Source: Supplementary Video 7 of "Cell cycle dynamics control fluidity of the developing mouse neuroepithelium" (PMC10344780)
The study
The authors examine cell rearrangements and tissue mechanics in the mouse embryonic spinal cord epithelium, using clonal labelling, live imaging, laser ablation and a vertex model.

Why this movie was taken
It is one example of cutting a single apical cell junction with a laser, here at embryonic day 10.5 (a companion movie shows E8.5). The sample is a dissected, flat-mounted brachial neural tube held in a fibrin gel at 37 °C, with no drug treatment described. ZO1-GFP (shown in grey) marks tight junctions, so it outlines cells at the apical surface. Single panel, apical view, anterior left, dorsal up. Spinning-disc imaging, one frame every 1.5 s; the printed clock runs from -15 s to 60 s, with the cut at 0 s. A pulsed 355 nm laser was aimed along a 2 µm anterior-posterior line near the middle of a dorsoventrally oriented cell edge. The cut position is not labelled in the frames examined (first and last). Scale bar 10 µm.

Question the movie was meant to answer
How, if at all, do the two end points (vertices) of the targeted junction move after the cut, and how fast?

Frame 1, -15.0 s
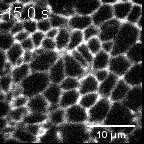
These are the apical ends of neural progenitors in the embryonic spinal cord, a pseudostratified epithelium in which each tall, thin cell reaches the lumen through a small apical face. ZO1-GFP marks the tight-junction belt sealing each cell to its neighbours. ZO-1 also links this belt to cortical actomyosin, so in epithelia generally each edge can carry contractile tension, balanced at the vertices by adjoining edges and cell pressure. Cutting one edge upsets that balance: fast separation of its vertices would indicate high tension relative to local drag, whereas little movement would suggest low tension or a stiff, viscous surround.

Fifteen seconds before the cut, the network is intact, with closed outlines around nearly every cell. Apical faces range from about 2 µm across to 5-7 µm. Some of this spread is expected because progenitors change apical area through the cell cycle, although whether they dilate or constrict at mitosis depends on region and tissue curvature (PMC10570144); some of the smallest may belong to cells withdrawing to differentiate, but ZO-1 alone cannot show this. ZO-1 is concentrated at many vertices, and a diffuse patch between two bright vertices near the centre may be a very small apex or a tilted junction. Many edges are fairly straight, compatible with tension but not a measure of it.

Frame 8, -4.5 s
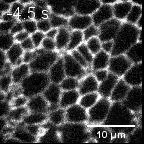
The epithelium holds a steady mechanical balance during these 10.5 s before the cut. The progenitors keep the same neighbours and nearly the same apical shapes, and no junction visibly shrinks away, forms or opens. Well-defined borders waver by less than about 0.1 µm, back and forth, and ZO1-GFP along individual edges varies no more than frame-to-frame noise. The diffuse ZO-1 patch near the centre also persists, so it is a lasting feature of the apical surface rather than a passing fluctuation.

Stillness does not mean the junctions are slack: strong tensions that cancel at each vertex would look the same as weak ones. In other epithelia, actomyosin pulses usually take tens of seconds or longer and neighbour exchanges take minutes or more, so little remodelling is expected in this time. This quiet baseline means that a sustained separation of two vertices within seconds of the cut could reasonably be attributed to lost junctional tension.

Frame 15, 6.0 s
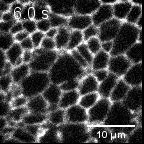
The laser has released tension along the boundary between two neighbouring progenitors just ventral to the diffuse ZO-1 patch. Their shared dorsoventral edge, 4-5 µm long, is still continuous at 0 s, but by 1.5 s its ZO-1 line is gone and the two apices share one outline. Bleaching alone could erase the line, but the small cell at its ventral end also changes shape: near the old vertex its dorsal border has jumped about 0.8 µm ventrally by 1.5 s and reaches about 1 µm by 6 s, squeezing the apex from about 2.8 to 2 µm in dorsoventral height. The dorsal end, beside the ZO-1-rich patch, moves only about 0.1 µm the other way, perhaps because more junctions anchor it there.

The ventral vertex alone therefore moves at 0.5 µm/s or more in the first 1.5 s, then slows sharply without stopping, as expected when stored tension relaxes against viscous drag and the pull of adjoining edges. Just posterior to this vertex, the stretch of border between the small cell and the posterior cut cell also loses most of its ZO-1 at 1.5 s, so the exact vertex is hard to place; this stretch may have been bleached or damaged with the edge. More distant cells keep their shapes, so the visible response is local. ZO-1 cannot show whether the two cells' membranes remain separate.

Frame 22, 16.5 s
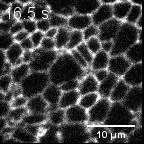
The network around the cut is still relaxing, now slowly. Between 6 and 16.5 s the small ventral cell's dorsal border creeps another 0.1-0.2 µm ventrally near the old vertex, and the border on its anterior side shifts by a similar amount, while cells farther away do not drift. The dorsal vertex stays beside the ZO-1-rich patch, moving by only a few hundredths of a micrometre. A fast jump followed by slow creep in the same direction fits release of local tension into a viscoelastic surround, with neighbouring junctions and cell cortices probably taking up the redistributed load.

The severed edge has not regained its ZO-1 line, and ZO1-GFP shows no bright band gathering around the shared outline. In other epithelia, actomyosin-driven repair usually takes minutes, so its absence here is unsurprising. The anterior part of the small cell's dorsal border remains traceable, whereas the stretch just posterior to the old vertex stays nearly empty of ZO-1, so its loss at the cut was not a passing dimming. Surrounding progenitors keep their neighbours, so the cut has not triggered visible rearrangement.

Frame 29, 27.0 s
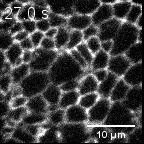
The cut region is approaching its new mechanical balance. From 16.5 to 27 s the small ventral progenitor's dorsal border creeps roughly another 0.1 µm ventrally near the old vertex, bringing its total shift to about 1.3 µm, while the adjoining border anterior to it and the dorsal vertex no longer drift detectably. The surrounding junctions and cortices have probably taken up most of the load that the severed edge carried, but the last of the recoil has taken tens of seconds rather than a few.

The severed edge still lacks a ZO-1 line, and no ZO-1-rich band tightens around the merged outline, so there is no visible repair or closure. The stretch of the small cell's dorsal border just posterior to the old vertex also remains depleted of ZO-1. Elsewhere, including among the small apices anterior and dorsal to the cut, junctions flicker but progenitors keep their neighbours.

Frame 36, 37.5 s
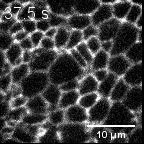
The cut region now holds a new balance. From 27 to 37.5 s the dorsal vertex stays beside the ZO-1-rich patch, the small ventral progenitor keeps its flattened apex, about 1.8 µm high, and its dorsal border no longer creeps measurably. The severed edge has not regained its ZO-1 line.

After a fast jump and some 25 s of slowing movement, this is the first interval without detectable drift near the cut. Slow viscous flow under a continuing imbalance should have kept the vertices moving, so the forces have rebalanced, either because surrounding junctions and apical cortices resist elastically or because steadily pulling junctions have changed their angles at the vertices. ZO-1 alone cannot show which.

Several outlines look crisper at 37.5 s, including the edge between the two narrow apices just posterior to the ZO-1-rich patch. Because this varies from frame to frame and spans cells far from the cut, it more likely reflects focus or noise than junction strengthening. The small anterior apices also flicker without exchanging neighbours.

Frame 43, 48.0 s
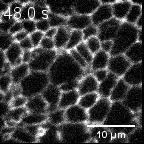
The cut region keeps its new mechanical balance, now about 20 s after its slow creep faded. The dorsal vertex stays beside the ZO-1-rich patch, and the merged outline neither widens nor tightens beyond frame-to-frame variation. The anterior part of the small ventral progenitor's dorsal border holds its displaced position, and the stretch posterior to the old vertex is still depleted of ZO-1 but no more so than just after the cut, so nothing suggests that the cell is opening further.

A balance this steady means that the loss of one edge was absorbed by its immediate surroundings: neither a spreading tear nor an active contraction follows it.

The severed edge still has no ZO-1 line, and no ZO-1-rich ring forms around the outline, so tight-junction repair is not visible. The edge between the two narrow apices posterior to the patch has dimmed again, supporting focus or noise over strengthening. The small anterior progenitors flicker but keep their neighbours.

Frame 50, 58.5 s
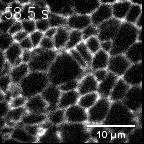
The cut region ends the recording close to the balance it reached about 25-30 s after ablation. The small ventral progenitor keeps its flattened apex, and its dorsal border shows no sustained drift, with the stretch posterior to the old vertex still depleted of ZO-1. The merged outline looks more pointed toward the ZO-1-rich patch in the last few seconds, but the change is only about 0.1 µm, and the uneven ZO-1 signal there could produce it through a small focus shift, so I would not call it renewed recoil.

The severed edge has no ZO-1 line and no ring has formed, so tight-junction repair is not visible within a minute. The small anterior apices flicker but keep their neighbours.

As an answer to the movie's question, the ends separated by about 1.5 µm, mostly through ventral movement: about 1.3 µm at the ventral end against roughly 0.2 µm at the dorsal end. About 0.9 µm of this came within 1.5 s of the last intact frame, an average of at least 0.6 µm/s, and the rest followed as slowing creep. This suggests the edge carried tension, but speed also depends on local drag, and one cut cannot show how tension changes with developmental stage.

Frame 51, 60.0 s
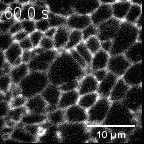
The progenitors stay in the mechanical balance reached after the cut, with no resolvable vertex movement in this last 1.5 s. The merged outline beside the ZO-1-rich patch differs from 58.5 s by only about 0.1 µm, so its pointed shape then was probably focus or noise rather than renewed recoil. The small ventral progenitor keeps its flattened apex, its dorsal border is still depleted of ZO-1 posterior to the old vertex, and the severed edge still has no ZO-1 line.

Among the small anterior apices, ZO-1 brightens on some edges and fades on others while the cells keep their neighbours. A faint line just inside the dorsal margin of the large progenitor anterior to the cut lies where ZO-1 was already diffuse, so a tilted junction or focus change is likelier than a new contact forming within 1.5 s.

The movie therefore ends with a fast local recoil, a slower relaxation over some 25 s, and no visible repair or rearrangement within a minute.

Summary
Neural progenitors tile the lumen with small apical faces joined by ZO-1-rich junctions, and pulls and pressures balance where edges meet. From -15 to 0 s this network was steady: cells kept their neighbours, and well-defined borders wavered by less than about 0.1 µm. The cut edge, 4-5 µm long and dorsoventral, was still continuous at 0 s. By 1.5 s its ZO-1 line had gone and two apices shared one outline. The small progenitor at its ventral end was flattened as its dorsal border jumped about 0.8 µm ventrally, then crept to about 1.3 µm over the next 25 s or so, while the dorsal end, beside a ZO-1-rich patch, moved only about 0.2 µm in all. Bleaching could erase the line but does not readily explain this shape change, so the edge probably carried tension. The stretch of the small cell's dorsal border just posterior to the old vertex also lost most of its ZO-1 at the cut and did not regain it. From about 27 to 60 s the region held a new balance, with neighbouring junctions and cortices probably sharing the load. No ZO-1 line returned, no ring gathered, and nearby cells did not visibly exchange neighbours. ZO-1 cannot show whether the two cells' membranes stayed separate.

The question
The movie answers this fairly well for one edge. The vertices moved apart unequally: about 1.3 µm at the ventral end and roughly 0.2 µm at the dorsal end. About 0.9 µm of separation had occurred by 1.5 s, an average of at least 0.6 µm/s; the exact moment of the cut within that interval is unknown, so the initial speed may be higher. A slower relaxation with a time constant of about 11 s added most of the rest and faded by about 27 s. Comparing 0 s with 1.5 s shows the jump, 6 s with 27 s the creep, and 27 s with 60 s the plateau. The direction and the two phases are clear, but the vertex itself is approximate because ZO-1 was lost beside it. Speed reflects both tension and drag. In the companion E8.5 cut the ends separated faster, by about 1.5 µm in the first 1.5 s, but one cut at each stage cannot establish a stage difference.

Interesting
First, recoil was mostly ventral. The dorsal vertex may be anchored by the junctions crowded around the ZO-1-rich patch. The ventral end also moved farther in the E8.5 cut (about 1.8 against 1.0 µm), with no such patch at its dorsal end, so anchoring may explain the strength of the asymmetry here but perhaps not its direction. The asymmetry is clear and its cause is not; repeated cuts on edges with and without such patches, with myosin labelled, would test it.

Second, that patch persists between two bright vertices throughout. It could be the shrinking apex of a differentiating cell withdrawing from the lumen, or a tilted junction. Its persistence is clear but its identity is not; z-stacks, hours of imaging and a neuronal reporter would distinguish these.

Third, two narrow apices posterior to the patch lie side by side along a straight shared edge, and could be recent sister cells. This is a guess from shape; sparse clonal labelling or tracking back to a division would test it, and cutting their shared edge would show whether a young junction carries different tension.

